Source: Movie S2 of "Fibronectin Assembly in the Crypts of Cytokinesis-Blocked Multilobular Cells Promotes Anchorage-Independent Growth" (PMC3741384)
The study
The authors use cultured cells to ask how growth without anchorage to a surface is regulated. They follow the cell cycle and cell division in cells kept in suspension, and compare them with attached cells.

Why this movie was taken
It is a long recording of GD25 cells, a mouse fibroblast-like line lacking integrin β1 and immortalised with SV40 large T antigen. Cells were collected in M-phase by mitotic shake-off ("M-cells") and kept unattached in medium containing methylcellulose. According to the caption, the cells have two nuclei at the start, and methylcellulose keeps the two cell lobes so closely pressed together that they cannot be told apart. Single panel, transmitted light on an inverted microscope (looks like phase contrast, but the mode is not stated for this movie); no fluorescent marker is mentioned. One frame every 5 min, about 29 h in total. No clock or scale bar is visible; scale not given.

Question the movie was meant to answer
How does the shape of a cell kept in suspension change over time, and how are its cell bodies arranged relative to one another?

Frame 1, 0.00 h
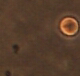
A GD25 fibroblast hangs in viscous methylcellulose with nothing to grip, so tension in its actomyosin cortex, unopposed by adhesions, probably gives it the round outline seen here, with a smooth, bright margin and no protrusions. On a surface, such a cell rounds up for mitosis, divides its chromosomes, and pinches in two with a contractile ring. The daughters then respread, and in many adherent cells their traction on the substrate helps stretch and break the last cytoplasmic bridge. This cell lacks β1 integrins, though other integrins could still support adhesion if a surface were available. SV40 large T antigen disables p53 and Rb; in suspended human fibroblasts it lets cells re-enter the cycle but does not restore the final cut (PMC6702736). The experiment therefore asks whether a cell can keep cycling while failing to complete its separation.

The cell was harvested in M-phase, and the caption says that it already has two nuclei, in lobes pressed tightly together. The frame cannot confirm this: the mottled interior shows neither two nuclei nor a furrow. Nor does the round outline argue against it. In the companion recording of GD25 M-cells in suspension, a plainly two-lobed cell looks like a single disc for a few minutes when it turns end-on. A binucleate body after furrow regression would also fit. The unblebbed edge gives no sign of apoptosis.

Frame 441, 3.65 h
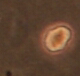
The cell now looks like a body of two broad lobes still joined or tightly pressed together, with shallow indentations facing each other across its waist. Apart from a modest lengthening at about 0.35-0.6 h, its outline stays nearly round until 1.94 h. It then lengthens abruptly within one five-minute interval and goes on lengthening, with the waist clearest now.

The long axis has grown by about half while the width has hardly changed, so the early round outline was only as wide as the pair's short axis. A single sphere stretching at constant volume should thin, and growth in under four hours is unlikely to supply the difference. The round outline was therefore probably an end-on view of stacked lobes, and the pair has turned in the gel; the two-lobed cells of the companion recording pass through just such a disc as they tumble. The slower lengthening after 2 h could be further tilting, growth, or the lobes easing apart as the cortex softens after mitosis.

A cytokinetic furrow usually closes within minutes; this waist deepens only slightly over more than an hour, arguing against a fresh division. Neither nuclei nor a bridge can be resolved, and the lobes have not separated.

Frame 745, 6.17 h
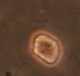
The two lobes stay together while the whole pair first tumbles through the gel and then keeps changing how its lobes meet. Between about 3.9 and 4.5 h the pair shifts by roughly half a cell width or more in most five-minute steps and its long axis swings through most orientations. On the way it passes through a view with a notch on each flank at 3.93 h, the plainest two-lobed profile so far. So large a move in minutes, with length and width nearly unchanged at first, is turning and drift of an intact pair.

After about 4.8 h the long axis settles, yet the contact keeps changing. A notch on one flank shallows, then deepens into a cleft running well into the body at 5.67-5.75 h, and by 6.17 h the margin has closed over, leaving only a short bright seam inside. This favours two closely apposed lobes over a binucleate body whose furrow has fully regressed. A cytokinetic ring would normally deepen its furrow steadily. Because the long axis holds its direction, the opening and closing must come from rolling about that axis or from the lobes themselves deforming; a blunt corner opposite the cleft suggests some local cortical contraction. Any bridge remains unresolved.

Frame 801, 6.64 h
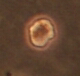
The two lobes are still held together, and the pair keeps shifting in the gel without dividing. By 6.48 h the darker interior shows as two patches, one toward each end, with a paler band between them level with a shallow dent in one flank. This fits two adjacent cell bodies, each probably with its nucleus and dense cytoplasm, though no nuclear envelope or bridge can be seen.

By 6.56 h the pair has moved abruptly and looks slightly shorter and rounder, and the flank now has a stepped notch beneath a projecting shoulder. A sudden move with foreshortening suggests that the pair turned, bringing the groove between the lobes to the edge, rather than a ring beginning to constrict. The corner opposite persists and sharpens around 6.40 h before blunting, so local cortical contraction remains plausible; the overlapping rim of one lobe could look similar.

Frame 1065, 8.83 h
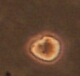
The two lobes stay together and still active in shape, with no sign of a new division. The outline is a compact oval at 7.00 h, grows blunt corners by 7.37 h, is almost diamond-shaped at 7.73 h and rounds up again by 8.10 h. Rotation of two smooth, round lobes would give curves and notches but not convex corners, so this strengthens the case that the cortex itself is deforming, probably through shifting local actomyosin tension. Turning probably contributes too, since the pair also drifts while a nearby speck stays put; whether it is carried by the medium or moves itself cannot be told.

By 8.83 h a cleft has reopened on one flank, and a pale wedge runs inward from it between a larger, darker body and a smaller, paler one. This again favours apposed lobes, although their apparent inequality may come from overlap. Small dark spots inside could be vesicles or folds; neither nuclei nor a bridge can be identified. The margin remains intact, without widespread apoptotic blebbing.

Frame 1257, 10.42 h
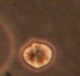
The pair still holds together as two apposed bodies, and this frame gives the clearest view of them yet. A pale seam runs from a notch on one flank to a pointed corner on the other, with dark cytoplasm on either side. The seam probably marks the contact plane seen nearly edge-on, although a fold or partly regressed furrow remains possible, and neither nuclei nor a bridge can be resolved.

The cleft vanishes into an almost circular outline at 9.09 h but is back within about twenty minutes. From 9.4 to 9.8 h it cuts in behind a small body that juts from one side, then fills by 9.9 h; by 10.15 h the body is elongated with a small bulge at one end. These fast, reversible changes do not resemble a steadily closing cytokinetic ring. The circular view is a little wider than the pair's usual short axis, and its silhouette shrinks only slightly. Turning end-on alone would shrink it more, so the lobes probably also pressed closer together. One corner lies at the end of the seam, so some corners may be where the flattened lobes meet rather than sites of local contraction.

The pair also shifts slightly toward a large, out-of-focus object that has just appeared, so flow may have helped turn it.

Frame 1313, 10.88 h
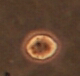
The two lobes stay together as the seam between them is lost from view, so what changes is probably their orientation and surface shape rather than their connection. The notch is already shallow five minutes on and gone by 10.58 h. A pale band returns faintly at 10.65 h, shrinks to a short streak at one flank by 10.73 h, and is absent from the smooth oval at 10.88 h. True fusion, or regression of a furrow, should not let the boundary reappear, so the pair has more likely rocked, tilting the contact plane out of edge-on view.

The corner that lay at the seam's end persists until 10.81 h and then blunts, which fits an edge where the lobes meet. The several blunt corners at 10.58 h are harder to explain by one contact plane, so the cortex is probably deforming too. Dark internal spots also rearrange, through turning or cytoplasmic movement. The large object left within one frame, yet the pair kept drifting, so that object alone cannot explain its motion.

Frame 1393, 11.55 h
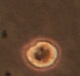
The two lobes remain apposed, and the boundary between them returns within minutes, which strengthens the earlier reading that it had only tilted out of view. By 10.99 h a thin, straight pale line crosses the body and ends at a sharp, bright corner, as expected if the contact plane is nearly edge-on and the corner is where the lobes meet. The line fades by 11.11 h, and an irregular pale streak between darker patches appears at 11.32-11.44 h; this may be the same contact tilted, or a surface fold.

As that corner rounds off after 11.32 h, the opposite flank becomes concave and then forms a stepped notch by 11.55 h. The pair has probably rocked, with some cortical deformation; no furrow closes in from both sides as in a typical division. A second speck drifts past in roughly the pair's direction, though faster, so medium flow probably carries and turns them. Nuclei and any bridge remain unresolved.

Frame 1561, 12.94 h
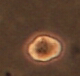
The pair keeps reshaping without dividing, but for more than an hour it gives little direct evidence of two lobes. The stepped notch has filled by about 11.8 h. From about 12.0 to 12.7 h the body is mostly compact, with a largely single, mottled dark interior and no clear seam. As it rounds from its most elongated shape at 11.90 h, the length falls by about an eighth within five minutes while the width increases slightly. Stacking the lobes along the viewing axis should leave the width alone and shrink the silhouette more, so the lobes have probably also pressed together into one rounder mass. Fusion cannot be excluded from these views, although the seam has vanished and returned before.

The margin stays active. One end draws out beyond the dark cytoplasm at 11.90 h, at 12.39 h and again by 12.94 h, each time after rounding up, and smaller notches and points come and go within minutes elsewhere. Repeated bulging on the same side probably reflects shifting cortical tension, with turning contributing; the second lobe swinging into view could look similar. No furrow steadily closes, and nuclei and any bridge remain unresolved.

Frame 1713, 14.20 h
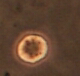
The pair returns to a compact, nearly round body and stays so for about an hour, again without dividing. The paler bulge seen at 12.94 h is gone by 13.15 h. The long axis shortens by about 13% while the short axis widens by nearly 10%, so the silhouette loses only about 5%. That is close to what a body of fixed volume does as it rounds up. Simply swinging one lobe behind the other should leave the width unchanged, so cortical tension has probably drawn the lobes into one compact mass, with some turning possible. The margin still shifts, with a flattened flank at 13.36 h and a small corner at 13.57 h that blunts afterward.

Inside, a short pale streak parts the dark cytoplasm near one side at 13.78-13.99 h, perhaps a tilted piece of the contact or a surface fold. By 14.20 h, dark granules ring a smoother, greyer centre. Organelles excluded from a nucleus would look like this, and so might a spindle region in a mitotic cell, but no nuclear envelope or chromosomes are resolved. Rounding alone is therefore no evidence of mitosis, since earlier round phases were reversible.

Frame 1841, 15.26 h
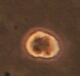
The two lobes begin to show again at the end of this interval, after about two hours of a compact, nearly round profile. By 15.18-15.26 h the body has lengthened, and a shallow dent opens on one flank where a short pale wedge separates two dark patches. A blunt corner lies roughly opposite, the same pairing of notch and corner that marked the contact at 10.42 h. The length grows and the width shrinks within five minutes without any change in silhouette area, so the compact mass may be turning into side view, or each lobe may be starting to round away from the other. Either way the returning boundary argues against complete fusion, although dark cytoplasm still spans the middle and a fold could look similar.

No spindle or chromosomes can be made out, so mitotic entry is neither shown nor excluded. The granule-ringed centre narrows to a band at 14.38 h, rounds by 14.56 h and is oval again at 14.91 h, more like a turning or rearranging interior than a spindle. A small shoulder at 14.91 h smooths within ten minutes, so local cortical deformation probably continues. The pair drifts past nearly stationary specks, and nuclei and any bridge remain unresolved.

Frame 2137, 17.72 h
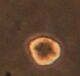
Both lobes go through a second division at nearly the same time, still without a surface, and the four products then pack back together. One end bulges out from 15.4 h, and between 15.53 and 15.68 h the compact mass opens into two smooth spheres with a narrow contact, as expected when mitotic cortical tension rounds each body. About a quarter of an hour later one sphere cleaves, at 15.93 h, and the other follows by 16.03 h. Each product has somewhat under half the volume of its sphere; chromosomes and rings remain unresolved. The synchrony fits sisters born together, perhaps sharing cytoplasm through a bridge.

The cluster does not disperse. From 16.13 h two of the products overlap so that they look like one round body, still distinct at 16.49 h at the end of an elongated row. The row is an oval at 16.90 h and a compact mass by 17.31 h. Cortical softening after mitosis, retained bridges, adhesion and confinement by methylcellulose could all contribute. Suspended human fibroblasts with large T likewise go from two lobes to four without cutting their bridges (PMC6702736). By 17.72 h individual bodies cannot be distinguished, so incomplete cytokinesis or fusion cannot be excluded.

This strongly supports two lobes throughout, and the cleft at 15.26 h may have been the start of mitotic rounding.

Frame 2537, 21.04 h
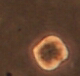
The products of the second division stay packed as one compact mass and now reshape slowly, as the original pair did between divisions, so they are probably in interphase. For the first hour the mass is a blunt-cornered, nearly round body with one continuous dark interior. It then becomes asymmetric: one end tapers by 19.38 h, and by 20.48 h a paler bulge projects beyond the dark cytoplasm with a dent at its base. By 21.04 h that dent is a stepped notch, and a corner has sharpened roughly opposite.

The bulge could be one of the four bodies turning into view or a cortical deformation. A notch and corner suggested a contact plane in the pair, but with four possible bodies they cannot show which ones meet. The smooth outline argues against loose packing, yet fusion or incomplete cytokinesis remains possible. The silhouette is about a fifth larger, through growth, flattening or turning. Nothing has separated, and the margin shows no apoptotic blebbing.

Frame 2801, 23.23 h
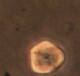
The four products of the second division probably remain together in interphase, with the mass deforming and perhaps rolling but not separating. The notch at 21.04 h is gone by 21.40 h, so it was not the start of detachment. The mass lengthens by 21.77 h, and at 22.25 h a thin dark line briefly crosses it where both flanks are slightly indented, probably a contact between bodies seen nearly edge-on, though a fold could look similar. It becomes bean-shaped with one concave flank at 22.50 h, then compact again by 22.86 h. The mass hardly drifts meanwhile, so shifting cortical tension is a likely cause, with rolling in place still possible; no furrow closes steadily.

From about 22.9 h the once continuous dark interior breaks into patches, and by 23.23 h these surround a small dark central spot within an outline of several blunt corners. Several bodies pressed together could produce corners where they meet, with the spot near their junction, but a vesicle, a fold or a focus change could look similar. Nuclei and most boundaries cannot be traced, so partial fusion remains possible. The margin still shows no widespread blebbing, which argues against apoptosis about seven hours after the division.

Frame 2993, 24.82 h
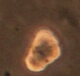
The mass now shows its lobed make-up more plainly, because bodies repeatedly push out and draw back on its margin while staying joined or pressed together. On one side a rounded lobe projects at 23.39 h, again at 23.64 h with dents on both sides, again near 24.1 h and once more at about 24.5 h, flattening within five to ten minutes in between. A notch beside it deepens by 23.76 h, with a small dark spot near its inner end, then closes, leaving a three-cornered outline by 24.02 h. After 24.6 h the mass lengthens instead, and by 24.82 h a rounded lobe bulges at one end, again with dents on both flanks.

The mass stays almost in place while that lobe comes and goes, so active change in cortical tension, or cytoplasm pushed past a locally weak cortex, fits better than wholesale turning; a body rolling into view remains possible. These two-sided waists resemble furrows, but no preceding rounding into spheres is seen, and they do not steadily close, so about nine hours after the division interphase remains more likely. The silhouette is now about half as large again as after repacking, as growth would produce, though flattening could add. Individual bodies and nuclei remain unresolved.

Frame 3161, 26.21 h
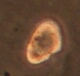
The mass holds one three-lobed arrangement for about an hour, so this interval probably shows contacting bodies and an active cortex more than turning. From 25.05 h a rounded lobe at each end and a blunt one on the flank keep nearly the same relative positions. The dents between them deepen and are clearest at about 25.5 h. By 25.75 h they have largely filled out, too reversible for a cytokinetic furrow. Rolling would be expected to shuffle the lobes, and the long axis hardly changes direction, so changing tension or pressure between bodies fits better, though slight tilting remains possible. The flank lobe pushes out again at 26.13 h with a dent on either side and draws back within about five minutes. Three of the four division products may be in profile, with the fourth hidden.

By 26.21 h the flank notch has become a step, and a pale zone inside partly separates the smaller lobe from the larger dark region. This could be their contact or a fold. Nuclei remain unresolved. The silhouette is now about 60% larger than just after repacking, roughly what a doubling of volume would give at constant shape, so the bodies may have nearly grown enough to divide; flattening could also contribute. None has rounded into a sphere.

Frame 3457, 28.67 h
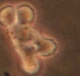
The mass enters a third round of division, still unattached, and this time its bodies divide one after another. One lobe rounds into a sphere by 27.08 h, linked to the rest by a narrow contact, and cleaves into two smaller spheres by about 27.3 h. A second is a smooth sphere by 27.87 h and two by about 28.1 h. A third rounds by 28.3 h, is furrowed by 28.5 h, and by 28.67 h has given two rounded bodies with a flat, bright seam between them. Each stays a sphere for only about ten to twenty minutes before it cleaves, as at the second division. The spread of just over an hour, against near-synchrony last time, suggests that the cell cycles have drifted apart; any bridges probably do not exchange cytoplasm freely enough to keep them in step.

The first products repack within half an hour: their spheres form a dumbbell by 27.8 h. Narrow connections around a pale gap could be bridges or adhesions, and gel confinement may help. No fourth body is seen to round up. At least seven bodies are therefore likely, but overlap in the middle of the cluster prevents a final count.

These divisions come about 11 to 12.5 h after the last, sooner than the 16 h taken from harvest to the second round. The clear separate bodies also argue against complete fusion.

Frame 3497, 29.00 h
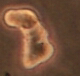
The newest daughters repack about twenty minutes after their sphere cleaved, and nothing has detached by the end of the recording. The upper two are still spheres at 28.83 h, but one five-minute step later they make one elongated body, which is a smooth sausage without a seam by the last view. Mitotic cortical tension has probably relaxed, letting them flatten together, although turning or regression of an incomplete furrow could also hide the boundary.

A rounded cap rises from the body beneath one of these daughters at 28.7 h and by 28.83 h is a sharply outlined sphere about as wide as a daughter, lying over it. It then loses contrast, though a curved edge remains at the junction to the end. It is perhaps a neighbouring body sliding across, or a large bleb being drawn back. Below, the pale gap is gone by 28.83 h and the cleft between the two lower lobes fills by 28.97 h, so those bodies pack together too.

This visible return from spheres to a smooth outline shows that compact shapes are weak evidence for fusion. Bridges and nuclei remain unresolved.

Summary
These GD25 cells grow and cycle without a surface, while their division products stay together. SV40 large T probably eases the anchorage requirement, although there is no comparison here; suspended human fibroblasts with large T also go from two lobes to four without cutting their bridges (PMC6702736). The initial round outline was probably two lobes seen end-on: it was only as wide as the pair's short axis, lengthened abruptly at 2.0 h, and matched what two-lobed cells in the companion movie show as they tumble. The pair tumbled conspicuously at 3.9-4.5 h. Until about 15 h, clefts and a seam opened, vanished and returned, through turning plus changes in how the lobes pressed together.

At 15.68 h both lobes were spheres; they cleaved at 15.93 and 16.03 h. The four products repacked into a compact mass by 17.31 h, which barely drifted but kept deforming, while its silhouette grew by about 70% before the next divisions. In the third round three bodies cleaved in turn, at about 27.3, 28.1 and 28.5 h; a fourth was not seen to divide. Their daughters also flattened together, leaving an elongated, irregular cluster at 29.00 h. Nothing visibly detached. Bridges, adhesion and gel confinement could each hold it together; the movie cannot separate them, though the companion movie's caption says that GD25 cells cannot complete cytokinesis in suspension.

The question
The movie answers the question partly. Overall shape is clear: it alternates between compact, rounded or angular outlines in probable interphase (14.20, 23.23 h) and separate spheres around division (15.68, 16.03, 27.1-28.7 h). The spheres last only ten to twenty minutes before cleaving. The bodies remain neighbours throughout, as a close pair, then a row and compact mass of four, then a larger, elongated cluster.

Two kinds of round outline should be kept apart. Before 2 h it is narrow, as in an end-on view. At 13-15 h the body rounds by getting shorter and wider, so there the lobes have probably been pressed into one compact mass. The contact between the first two lobes is best seen at 3.93, 5.7, 8.83, 9.7, 10.42 and 10.99 h. Detailed arrangement is less certain: overlap and turning hide bodies, at least seven are likely at the end but cannot be counted, and neither nuclei nor bridges are resolved. Physical continuity between bodies remains untested.

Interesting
1. The divisions lose synchrony and come sooner. Both lobes cleaved within about six minutes of each other near 16 h, but the next round spread over just over an hour, roughly 11 to 12.5 h later. The longer first interval could include recovery from harvest, and the spread suggests that any bridges do not exchange cytoplasm freely. Timing is fairly sure, cause is not, and this is one cluster. Test: FUCCI reporters in many clusters, with photoactivated GFP to measure exchange.

2. Daughters repack quickly, from spheres to a joint elongated outline about 20 to 30 minutes after cleavage in each pair that can be followed (near 16.4, 27.8 and 28.9 h). Falling mitotic tension and adhesion or a bridge could drive this. The repacking is clear; the mechanism is a guess. Test: membrane and midbody markers, cadherin blockade, bridge cutting, and varied gel stiffness.

3. The unattached mass keeps changing shape in interphase. One lobe pushed out and drew back several times between 23.4 and 24.5 h while the mass hardly moved, and the three-lobed arrangement at 25.05-25.52 h was steady, so turning alone is unlikely and cortical contractility is probable (moderate confidence). Test: three-dimensional imaging of labelled myosin, with and without blebbistatin or a ROCK inhibitor.

